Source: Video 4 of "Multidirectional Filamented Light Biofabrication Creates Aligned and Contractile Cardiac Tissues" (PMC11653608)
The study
The authors project patterned UV light into a cell-laden GelMA hydrogel. The light breaks into fine filaments that leave microfilaments and microchannels in the gel, intended to guide cell orientation. They test how projection direction affects the structure and movement of the tissues.

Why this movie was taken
It is an extended contractility recording of a living tissue made from human iPSC-derived cardiomyocytes (45 × 10^6 cells per mL, GelMA with Matrigel). Light was projected in two layers at 90° to each other; another movie shows a tissue made with a single light direction. Single panel, greyscale optical microscopy; no fluorescent marker is described, and brightness is not a reporter. Nominal printed size is 2 × 2 mm, 0.5 mm thick. No clock or scale bar is visible in the two frames seen. Contraction videos were generally recorded at 30 frames per second, but many frames in this file are repeats, so real timing is uncertain. Age, electrical pacing, and any movement of stage or sample are not stated for this movie.

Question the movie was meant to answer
Does the two-layer tissue move, and if so, in what pattern, direction and rhythm across its area?

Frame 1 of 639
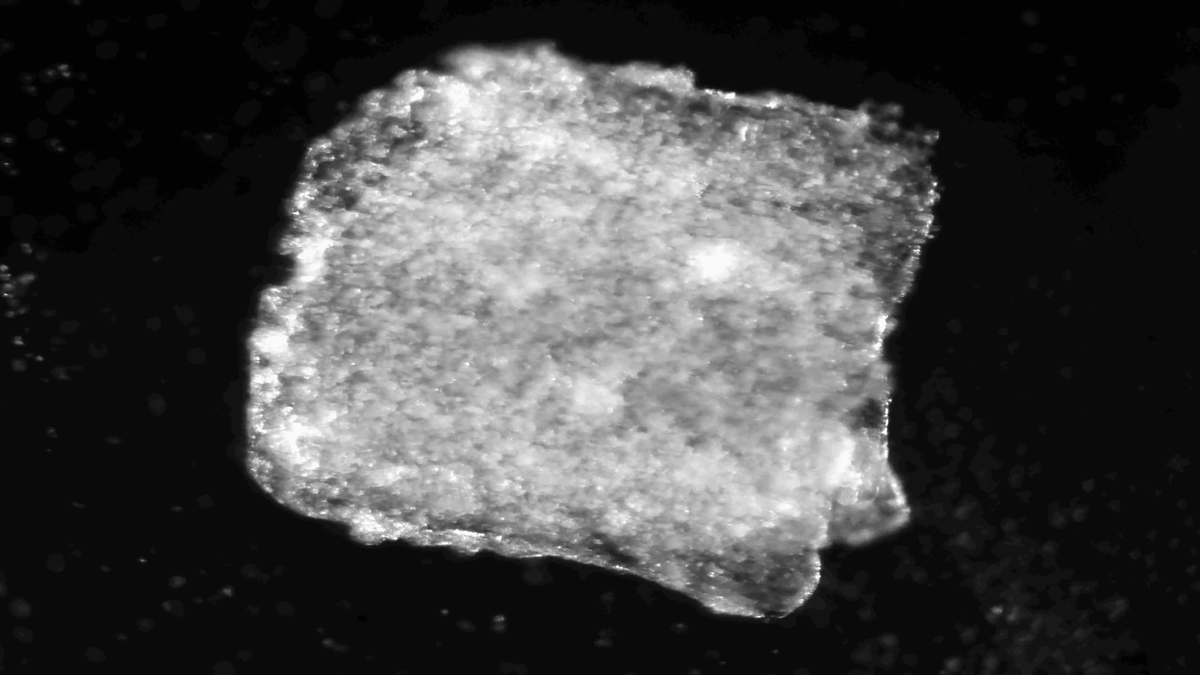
This tissue is a small block of human iPSC-derived cardiomyocytes packed into a soft GelMA-Matrigel gel. In cardiac muscle generally, an action potential lets calcium into each cell, the calcium releases more from internal stores, and myosin pulls on actin until the calcium is pumped away. Gap junctions pass the excitation from cell to cell, so a well-connected tissue beats as one, while poorly coupled patches beat separately. Each cell shortens mainly along its myofibrils, so cell orientation sets the direction of pull. Here the gel's filaments and channels were written in two layers at 90°, and the movie asks whether the layers pull along different axes, bend the sheet, or share one rhythm.

The tissue is now a continuous, densely scattering slab with no obvious gaps in its interior, so coupling across it is plausible but untested. In the close-up, a fine grain runs mostly along one axis, probably the filament direction of the layer in focus; single cells and a crossing layer cannot be resolved. The margins are ragged, and one corner carries a thin, folded-looking flap, which suggests a compliant edge that may move more freely than the thick centre. One frame cannot show whether the muscle is relaxed or mid-contraction.

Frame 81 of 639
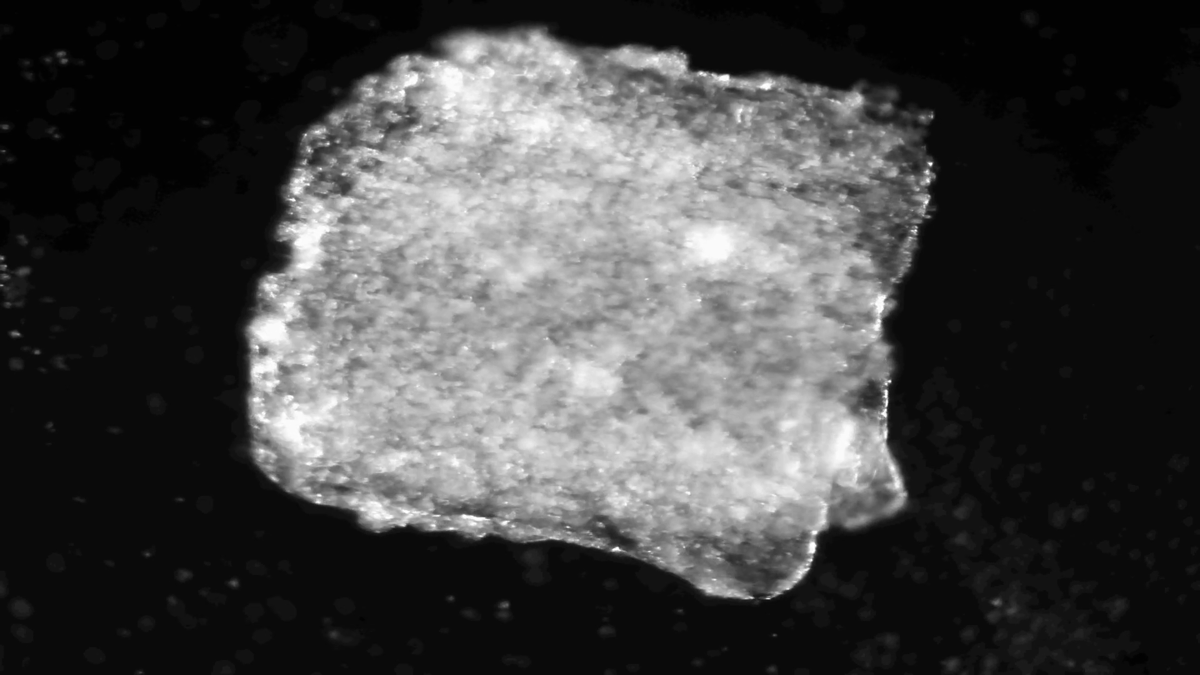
The tissue contracts strongly and then relaxes, so its cardiomyocytes generate enough force together to deform the whole slab. The beat opens along the grain: the upper and lower margins each begin to shorten while the middle between them hardly does, and the upper half slides one way as the rounded lower corner slides the other, a brief shear or twist. The upper margin then draws inward, the sheet narrows by roughly 6-7% between its upper and lower margins, and the corner flap tucks in.

The margins end about 4% shorter along the grain, so the tissue pulls on both axes, though more across the grain. Crossing layers could do this, but the sheet may also be bending: at the peak, bright bands flank a darker middle, as if the surface arches. Both margins start together at this sampling, which fits well-coupled excitation, and one beat gives no rhythm.

The relaxed tissue settles 2-3% of its width farther toward its upper margin. Specks beside the flap stay fixed and others drift less, so the whole scene did not shift; the beat probably displaced the tissue. After a still diastole, the lower rim just begins to gather again, opening a second beat.

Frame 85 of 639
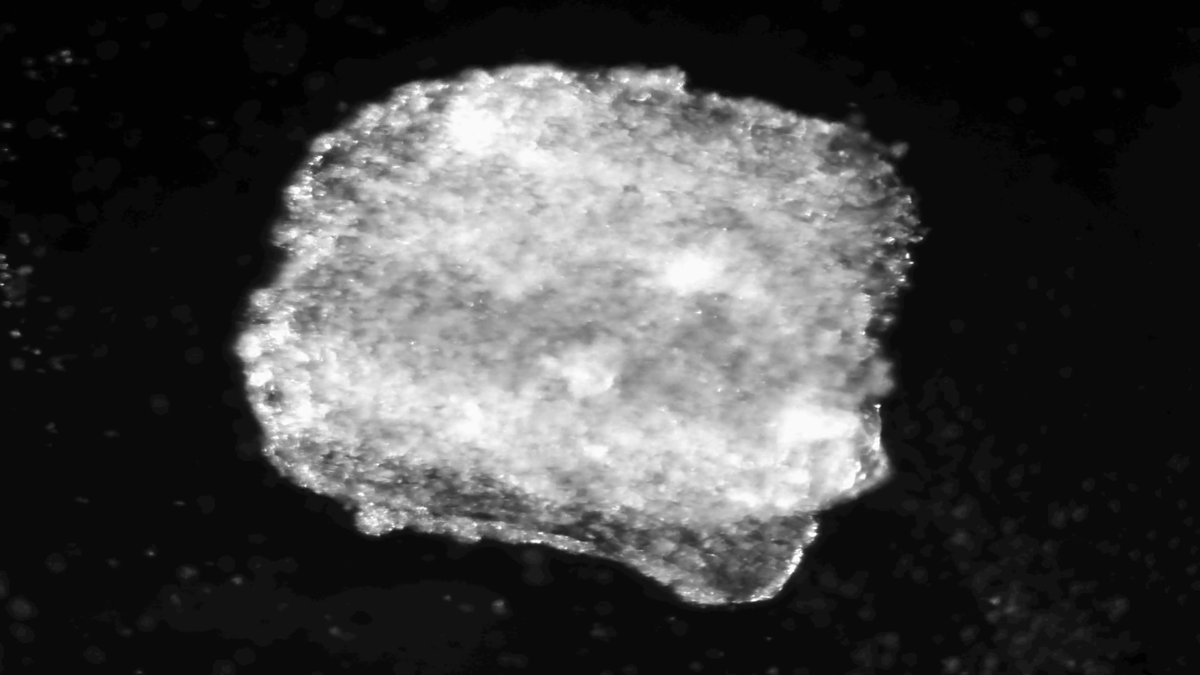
The tissue drives its second contraction to near peak, so the beat recurs, though two beats cannot establish a rhythm. This one spreads in order: the lower rim, already gathering along the grain, shortens further, and only then does the upper margin pull in, its sharp corner rounding off and the flap tucking toward the body. In the first beat both margins began together, so the activation order or the mechanical load probably differs now. Debris stays almost still.

The outline narrows by about 5% across the grain. Its greatest length hardly changes, yet the upper and lower margins each shorten by about 4-5% along the grain while the middle shortens about 1%. Two bright interior patches converge across the grain by nearly a quarter, much more than the outline narrows, while the lower rim hardly moves across the grain and a darker band beside it broadens. This strengthens bending, probably because the contractile layers pull unequally through the thickness, though tilt may exaggerate the convergence.

The lag between margins is brief, fitting good gap-junction coupling, but it could also be mechanical. Relaxation has not begun.

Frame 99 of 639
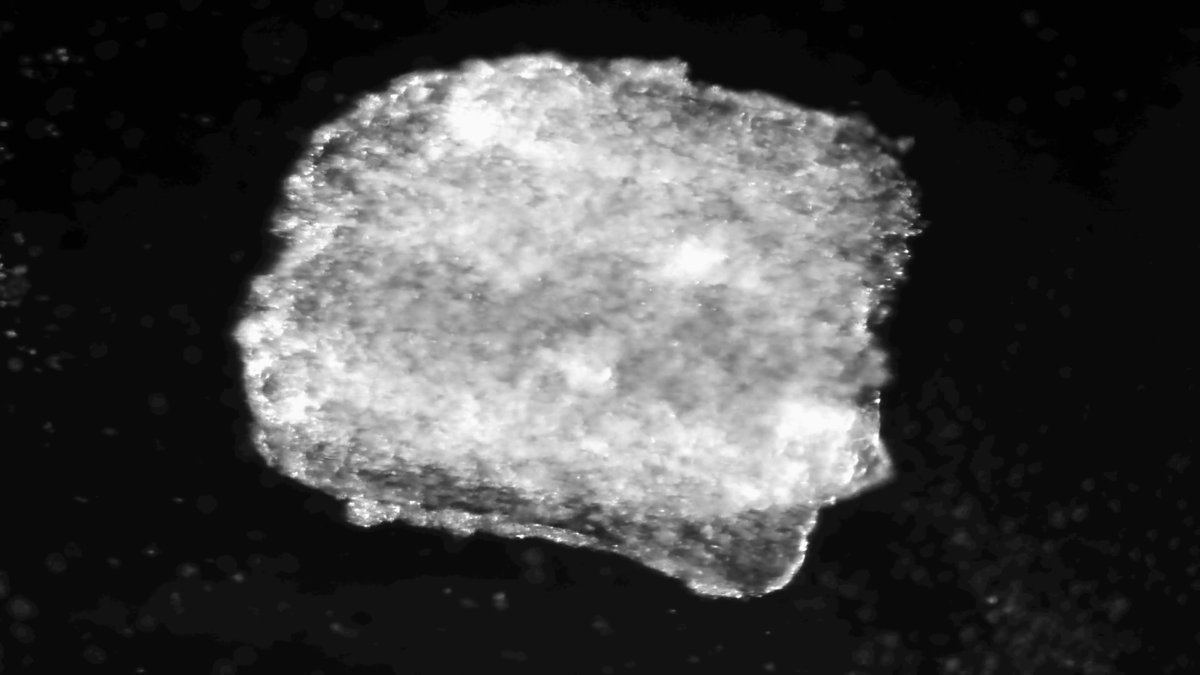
The tissue passes its peak and begins to relax. It tightens very slightly more, holds close to that posture, then lengthens again. Within the cells, calcium is probably being pumped back into stores and out across the membrane, so cross-bridges detach and the elastic gel and sarcomeres recoil.

The upper margin moves outward, its sharp corner begins to re-emerge, and the two interior bright patches separate. The outline widens by only about 1%, because the lower rim and flap rise in the same direction while debris barely moves. The dark band beside the rim narrows, reversing its broadening during contraction. Together these favour the sheet unbending or rocking back over simple in-plane lengthening. Unequal pull of the two layers through the thickness could produce this, but the view from above cannot assign it to them.

The lower rim, which began this beat, also lets go first: it has regained more than half of its shortening along the grain while the upper margin keeps nearly all of its own. An earlier-activated edge would also relax earlier, though a softer edge could recoil sooner. No patch beats separately, and relaxation is incomplete.

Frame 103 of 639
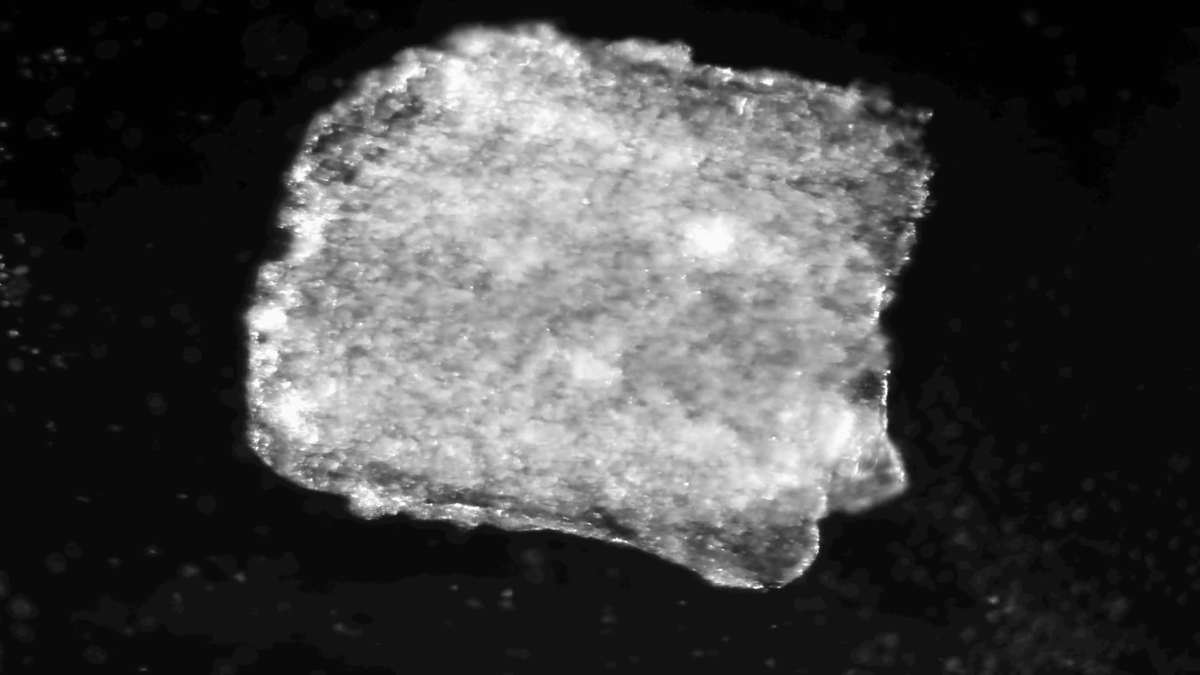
The tissue completes most of its relaxation: as the cardiomyocytes' cross-bridges detach, stored elastic strain in the gel and sarcomeres probably pushes the slab back toward its rest shape. The outline regains about 4% across the grain, most of what this beat took. Its greatest length along the grain is unchanged, but the upper margin respreads by roughly 3%, catching up with the lower rim, which had released earlier.

The recovery is lopsided. The upper margin and its sharp corner travel furthest, the lower rim creeps slightly the same way, and the corner flap swings outward and opens. The two interior bright patches separate by far more than the outline widens, and the bright bands flanking the darker middle fade into an even surface. Those bands therefore belong to the contracted posture, which strengthens the case that the sheet arches during each beat and flattens afterward, although changing focus and tilt also alter brightness.

No patch is still contracting on its own. Whether this is full rest needs a following still period.

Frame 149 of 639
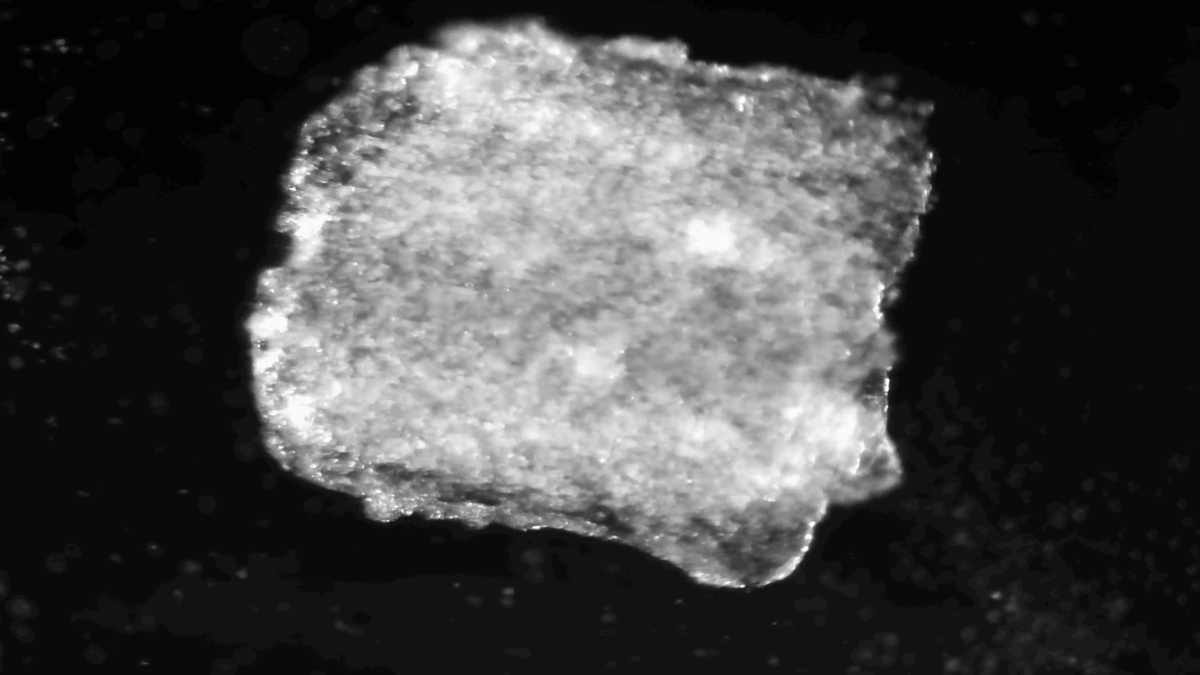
The tissue rests, then starts a third beat. The upper margin first recovers a last small amount and the slab then holds still through most of the interval, as expected in diastole, when low calcium keeps most cross-bridges detached. This confirms that relaxation was nearly complete.

The new contraction appears only in the latest posture. The rounded lower corner opposite the flap draws inward, the lower lobe rounds and shifts toward it, and the flap tucks in slightly. The rim has gathered by about 4% along the surface grain, while the dark band beside it broadens and the two interior patches converge slightly. The upper margin has not shortened at all yet.

The beat therefore opens along the grain at the lower rim, as the second one did. The lower edge may be activated first, or excitation may be nearly simultaneous with this thinner edge yielding sooner; curling could also foreshorten it. The three onsets so far are each about 66-68 file frames apart, the first hint of a steady rhythm.

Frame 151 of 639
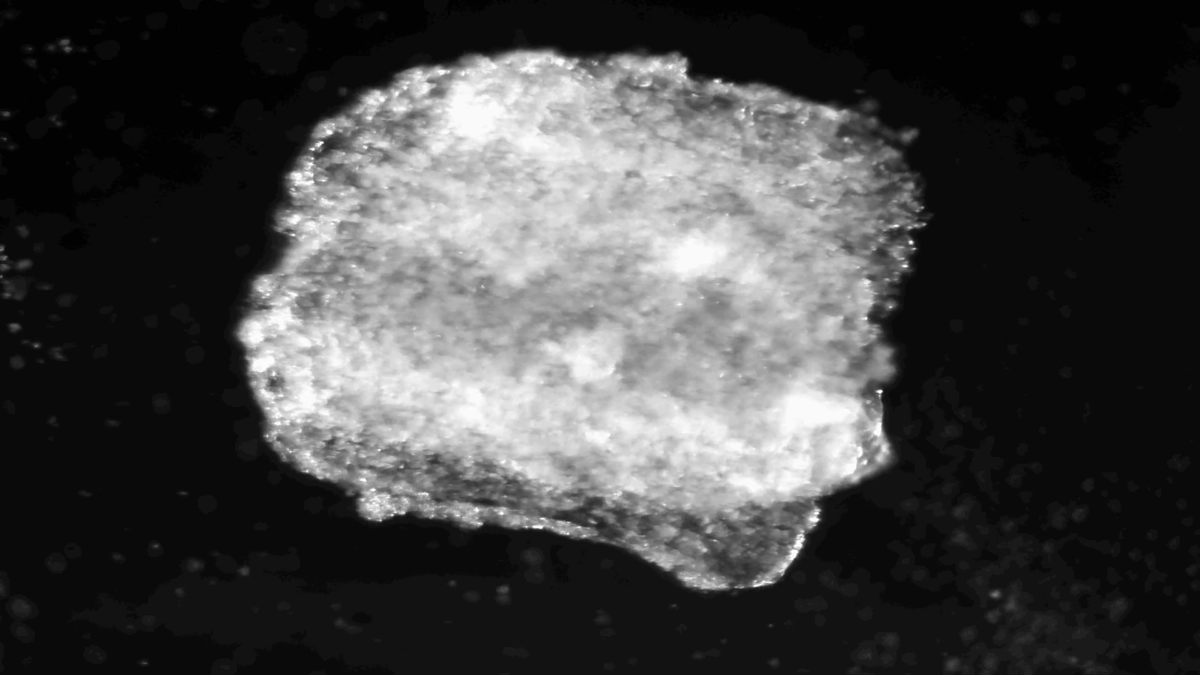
The third beat now engages the whole sheet: the cardiomyocytes beneath the upper margin, almost at rest a moment ago, have shortened or been pulled in. That margin moves inward, its sharp corner rounds off, and the outline narrows about 5% across the grain. The lower rim stays gathered and the upper margin now shortens by about 3% along the grain, while the middle and the greatest length barely change. Along-grain shortening at the rim is therefore the first stage of the beat, and cross-grain narrowing follows on top of it.

The interior patches converge by roughly 15%, much more than the outline narrows, and the bright bands flanking a darker middle return, so the sheet probably arches again. It also shifts slightly along the grain while debris barely moves, suggesting it rocks as it pulls.

The upper margin follows the lower edge within two file frames. In stimulated monolayers of iPSC-derived cardiomyocytes, conduction runs at about 9-11 cm/s (PMC7844414), so 2 mm would take roughly 20 ms. The lag could reflect such activation spread or slower bending of a thicker region. Relaxation has not begun.

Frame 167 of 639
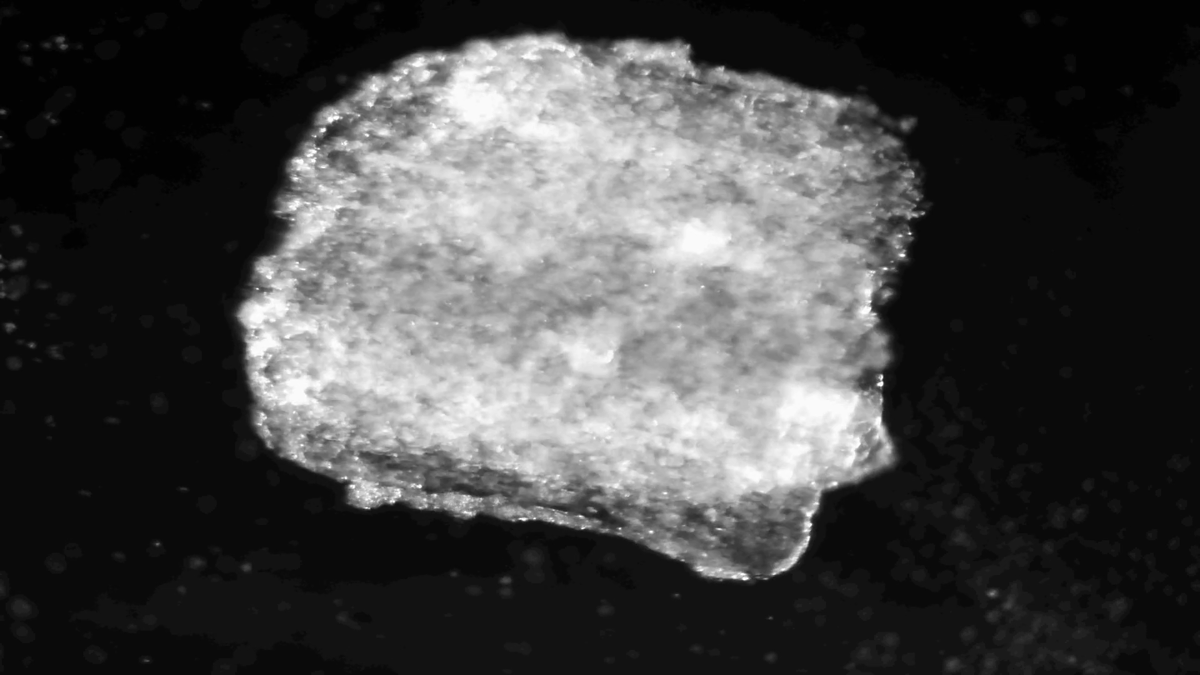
The tissue reaches the peak of its third beat, holds close to it, and begins to relax. The upper margin pulls in slightly further, then moves outward slowly at first and faster toward the end. Cross-bridges are probably detaching as calcium falls, letting strained gel and sarcomeres recoil, though repeated frames prevent real timing.

The outline regains only about 1% across the grain because the lower rim follows the upper margin in the same direction while debris moves little. The two interior patches separate again from their closest approach, the middle becomes more even, and the dark band beside the rim narrows. This repeats the second beat's early relaxation, supporting unbending or rocking as a consistent mechanical response.

The lower rim has meanwhile lost nearly all its shortening along the grain: the corner opposite the flap moves outward and the lobe sharpens, while the upper margin is still about 3% short. The edge that gathered first is thus again the first to let go, as expected if it is activated earlier, though a thinner edge could also recoil sooner. Relaxation is incomplete, and no region beats separately.

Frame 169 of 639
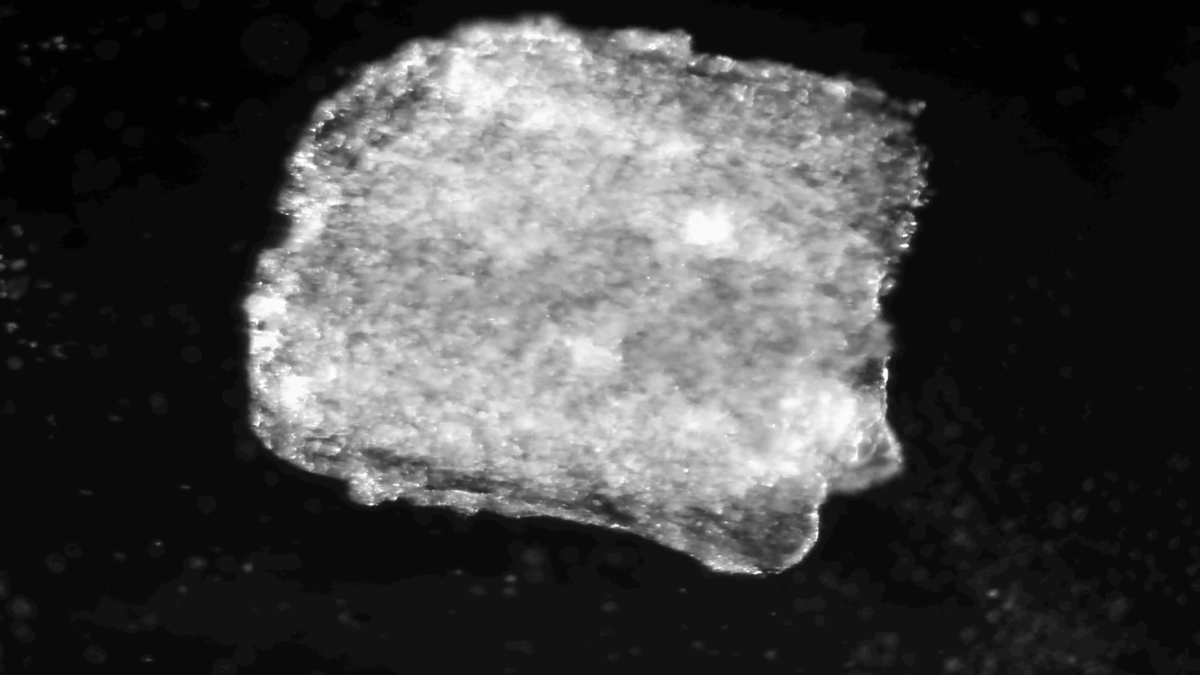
The tissue enters the fast phase of its third relaxation. The cardiomyocytes' cross-bridges are probably now detaching in large numbers as calcium falls, so strained gel and sarcomeres recoil faster than they did near the peak. The upper margin springs outward and its sharp corner re-emerges in essentially one step; the newest posture adds little and may be a repeated image, so the speed cannot be timed.

The outline regains about 2% across the grain, but the change is uneven. The two interior patches separate by roughly 8%, while the stretch between the lower patch and the rim shortens slightly and the dark band there narrows. Muscle simply lengthening in-plane would not shorten that strip, so an arched sheet flattening or rocking back fits better. The tissue also slides slightly along the grain toward the flap while debris stays still, and the flap opens. Relaxation is probably still incomplete, since less width has returned than this beat removed.

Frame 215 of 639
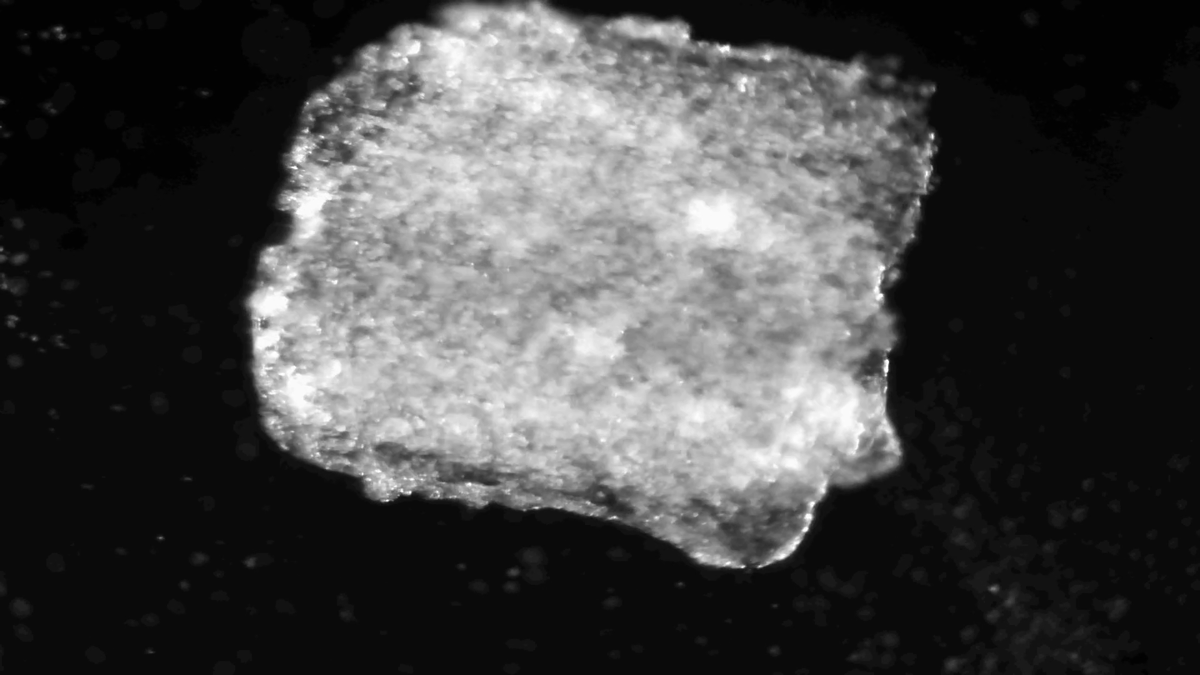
The tissue completes its third relaxation, rests, then begins a fourth beat. Early on, the upper margin and sharp corner recover their remaining distance and the flap swings open. The slab then holds still through most of the interval, in diastole, so the beat left no visible residual shortening. It does leave displacement: the sheet comes to rest about 4-5% of its width farther in the upper margin's direction than before the beat, lower rim included.

The latest posture repeats the third beat's opening: the rounded lower corner moves inward along the grain, the lobe rounds, the flap tucks in, and the dark band beside the rim broadens. The interior patches converge slightly, while the upper margin stays near rest. The lower-edge lead is therefore reproducible. A consistent activation site there could explain it, but a thinner edge yielding or curling first would repeat too.

Successive onsets remain roughly 66-68 file frames apart, now over three intervals, which makes a regular rhythm likely. Pacemaker-like cardiomyocytes or external pacing could set it; repeated frames prevent a true rate.

